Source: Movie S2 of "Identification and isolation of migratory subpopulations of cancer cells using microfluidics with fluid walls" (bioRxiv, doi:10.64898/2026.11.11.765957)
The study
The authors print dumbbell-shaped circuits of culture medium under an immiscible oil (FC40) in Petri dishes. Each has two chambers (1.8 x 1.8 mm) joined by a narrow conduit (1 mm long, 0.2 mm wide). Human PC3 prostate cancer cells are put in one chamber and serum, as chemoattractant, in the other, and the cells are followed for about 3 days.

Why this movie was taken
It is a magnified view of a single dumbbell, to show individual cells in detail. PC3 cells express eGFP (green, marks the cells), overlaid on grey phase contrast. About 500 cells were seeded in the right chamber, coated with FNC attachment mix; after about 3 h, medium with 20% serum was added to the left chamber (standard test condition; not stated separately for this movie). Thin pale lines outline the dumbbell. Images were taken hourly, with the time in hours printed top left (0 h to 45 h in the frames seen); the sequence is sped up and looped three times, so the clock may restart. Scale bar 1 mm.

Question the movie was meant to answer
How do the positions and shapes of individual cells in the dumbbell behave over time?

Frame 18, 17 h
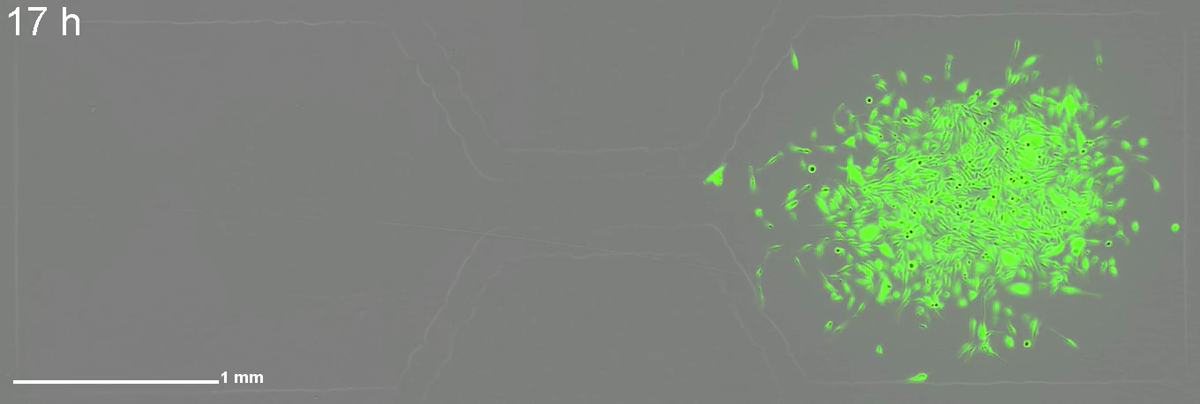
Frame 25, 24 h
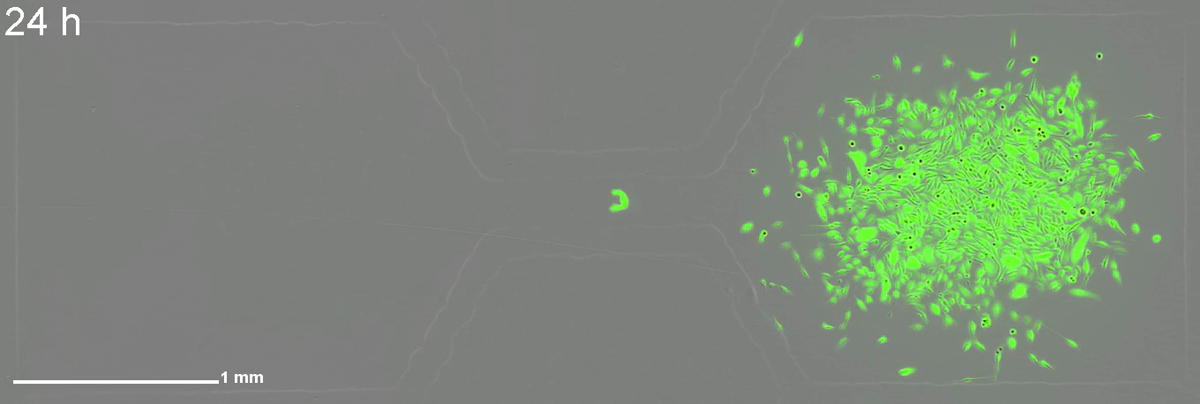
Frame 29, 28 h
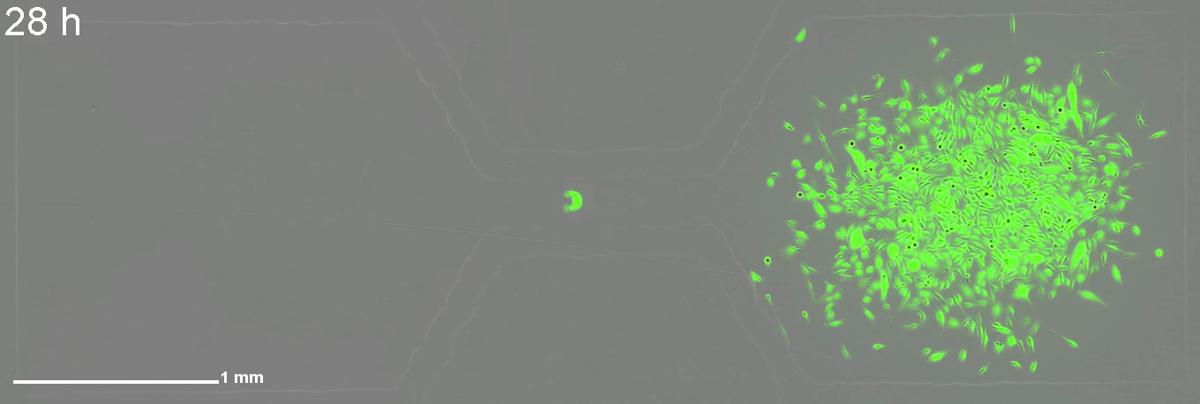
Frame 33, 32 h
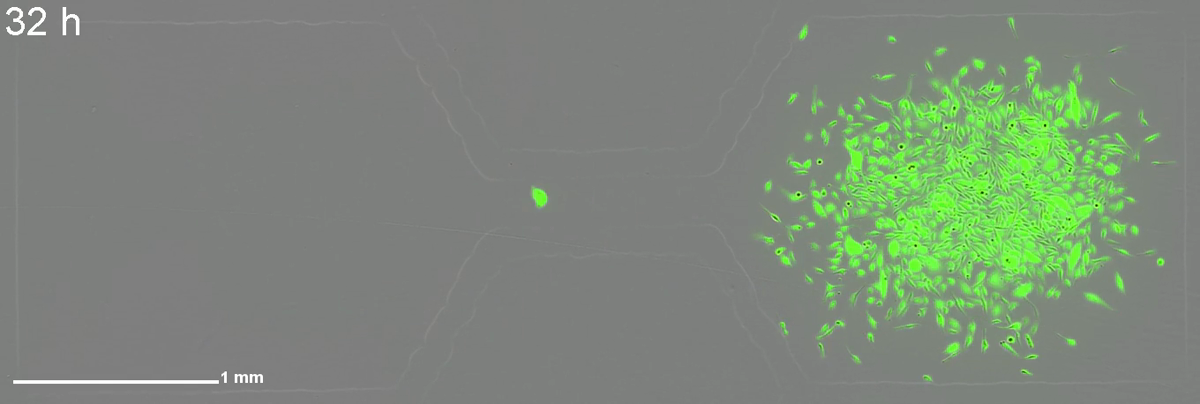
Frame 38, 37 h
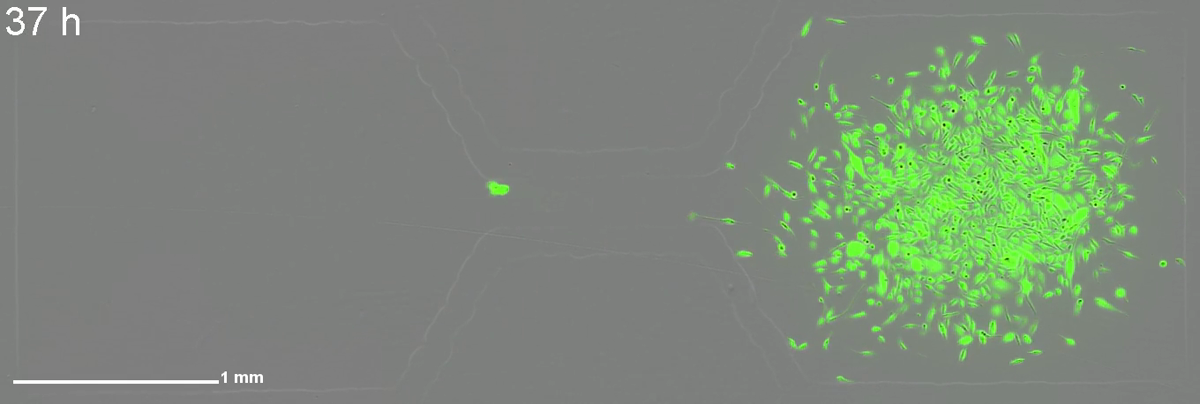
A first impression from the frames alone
An exceptionally large cell, not a small motile one, is the solitary and highly persistent pioneer. Seen: one outsized eGFP cell clears the patch by about 5 h, enters the conduit at about 17 h and exits by about 41 h without a visible net reversal at hourly sampling. No other cell is in the conduit until about 36 h. Similarly broad cells in the patch reshape but hardly travel. Established: polyploid giant cells occur in PC3 cultures. Inference: a minority of giants may be in a highly persistent motile state, or this one simply escaped crowding early, before the gradient was established. Size alone does not explain it.

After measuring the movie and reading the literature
A giant prostate cancer cell crosses first, steadily
In one dish circuit the first cancer cell through a narrow passage was three to four times larger in area than its neighbours and never turned back, but small cells in other circuits cross about as directly and can be faster, and large, slow, steady cancer cells are already described.

What cannot be tested comes first: DNA content, whether giants cross more often than their share, and whether serum steers this cell. The movies are chosen examples, the dense patch cannot be segmented, and no no-serum movie was available.

The description itself holds. One PC3 cell is already broad at the left edge of the patch at 2-3 h and free of it by 4-5 h. It covers about 4,600-5,400 um2 while compact before the conduit and about 7,000 um2 inside, against medians of about 1,500-1,760 um2 for separable cells. From 17 to 41 h, 24 of 24 hourly steps go toward the serum, with net over path 0.97 at 54 um/h; before the conduit it is 11 of 11 and 0.95. The background does not drift. No other cell is inside until 37 h. Afterwards it rounds up, spreads again and loses direction.

The wider idea, that some giants form a persistent motile minority, is only partly supported. Two of six first crossers displayed in Movie S1 are giant. The second overtakes small cells waiting at the mouth. But in the conduit the two giants have straightness 0.95 and 0.82, while smaller pioneers have 0.93, 0.89, 0.82, 0.82 and 0.52, so only one giant stands out; the second giant's value is also blurred by an object switch in its track. One small cell crosses almost three times faster. In that same dumbbell a still larger cell stays near the mouth, sends a long process into the conduit and never goes through. Size is thus neither needed nor enough. First crossers are selected for having crossed, and this alone is about as likely an explanation as an intrinsic state.

The source paper reports much of this: a larger, slower group of 11 among 58 migrated cells, similar starting sizes of migrated and non-migrated cells, and early entry read as exploration. Similar starting sizes speak against giants as the usual pioneers. I found no plot of persistence against size in what I opened; Figures 1-3 and 5 and most supplementary figures were read only as captions.

The nearest known result is that cisplatin-induced giant PC3 cells are more direct and follow a serum gradient, with no link between area and motility within a group. Giant breast cancer cells are slow and persistent. What remains is one well-seen untreated giant, with one independent giant repeat: a new case of a known kind. The deciding test is area at 0 h against crossing in all dumbbells, with DNA stain and the no-serum controls.

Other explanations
1) Selection, edge position and geometry: the first crosser of a narrow conduit with open space ahead must look persistent; size incidental (about 45%). For: S6 fast small cell 7/7 leftward steps, 0.93, 149 um/h; S1 left-middle 12/12, 0.89; S3 17/18, 0.82. Against: this giant is also straight before the conduit; one small S4 pioneer is not (28/35, 0.52). 2) Serum chemotaxis alone (about 7%): it clears the patch at 4-5 h, about when or before the paper's estimate of a stable gradient (about 6 h; the offset to the movie clock is uncertain). For: serum raises crossing in the paper and it stops after reaching the serum side. 3) Flattening under the shallow ceiling (estimated 1.3 um) may add to the area in the conduit but does not explain the size at 2-10 h or about 10,000 um2 in the far chamber. 4) Several adhering cells: under 2%; one body throughout, though nuclei are not seen. 5) Drift or loop artefact: under 1%.

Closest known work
Nearest: PMC10338627 (opened, passages): cisplatin-induced enlarged polyaneuploid PC3 cells; same line and 0-20% serum gradient; longer net distance, more direct, chemotactic where parental cells are not; deform through channels; area not correlated with motility within either group. What is left as new: only that an untreated very large PC3 cell can be the first crosser of a fluid-walled conduit (2 of 6 displayed dumbbells), and the paper's own large group mostly covers that. PMC6085392 (opened, passages): giant MDA-MB-231 cells slower but about 35% more persistent; breast line, paclitaxel study. PMC10531202 (opened, passages): tetraploid MFH and RKO clones migrate and invade more. PMC1828067 (abstract only): osteopontin raises multinucleated giant cells in PC3. PMC5762897, PMC4435023 (abstract openings only): microfluidic isolation of migratory cells.

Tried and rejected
Reversals hidden in the track: none in 24 steps. Earlier cells in the conduit: none before 37 h. Giants more persistent than small pioneers: not supported by the counts. S6 slow cell: the automatic track takes small cells at the mouth at 20-24 h (areas 2,018 and 961 um2), so its 23/24 steps, ratio 0.82 and 20-46 h include an object switch; the true crossing is from about 27 h, and its net speed over 28-48 h is still about 53 um/h from the listed positions. The half-size S1 view of the same cell gives 22/24 and 0.77. S1 left-top jumped between objects (723 um step, ratio 0.16) and is not used. Base rate of giants in the patch: not measurable at this resolution. That other broad cells 'hardly travel': only one was followed (S6 mouth cell); patch cells were not tracked. Its outline of about 20,000 um2 may include neighbours early; by eye it is one body and clearly the largest from 13 h.

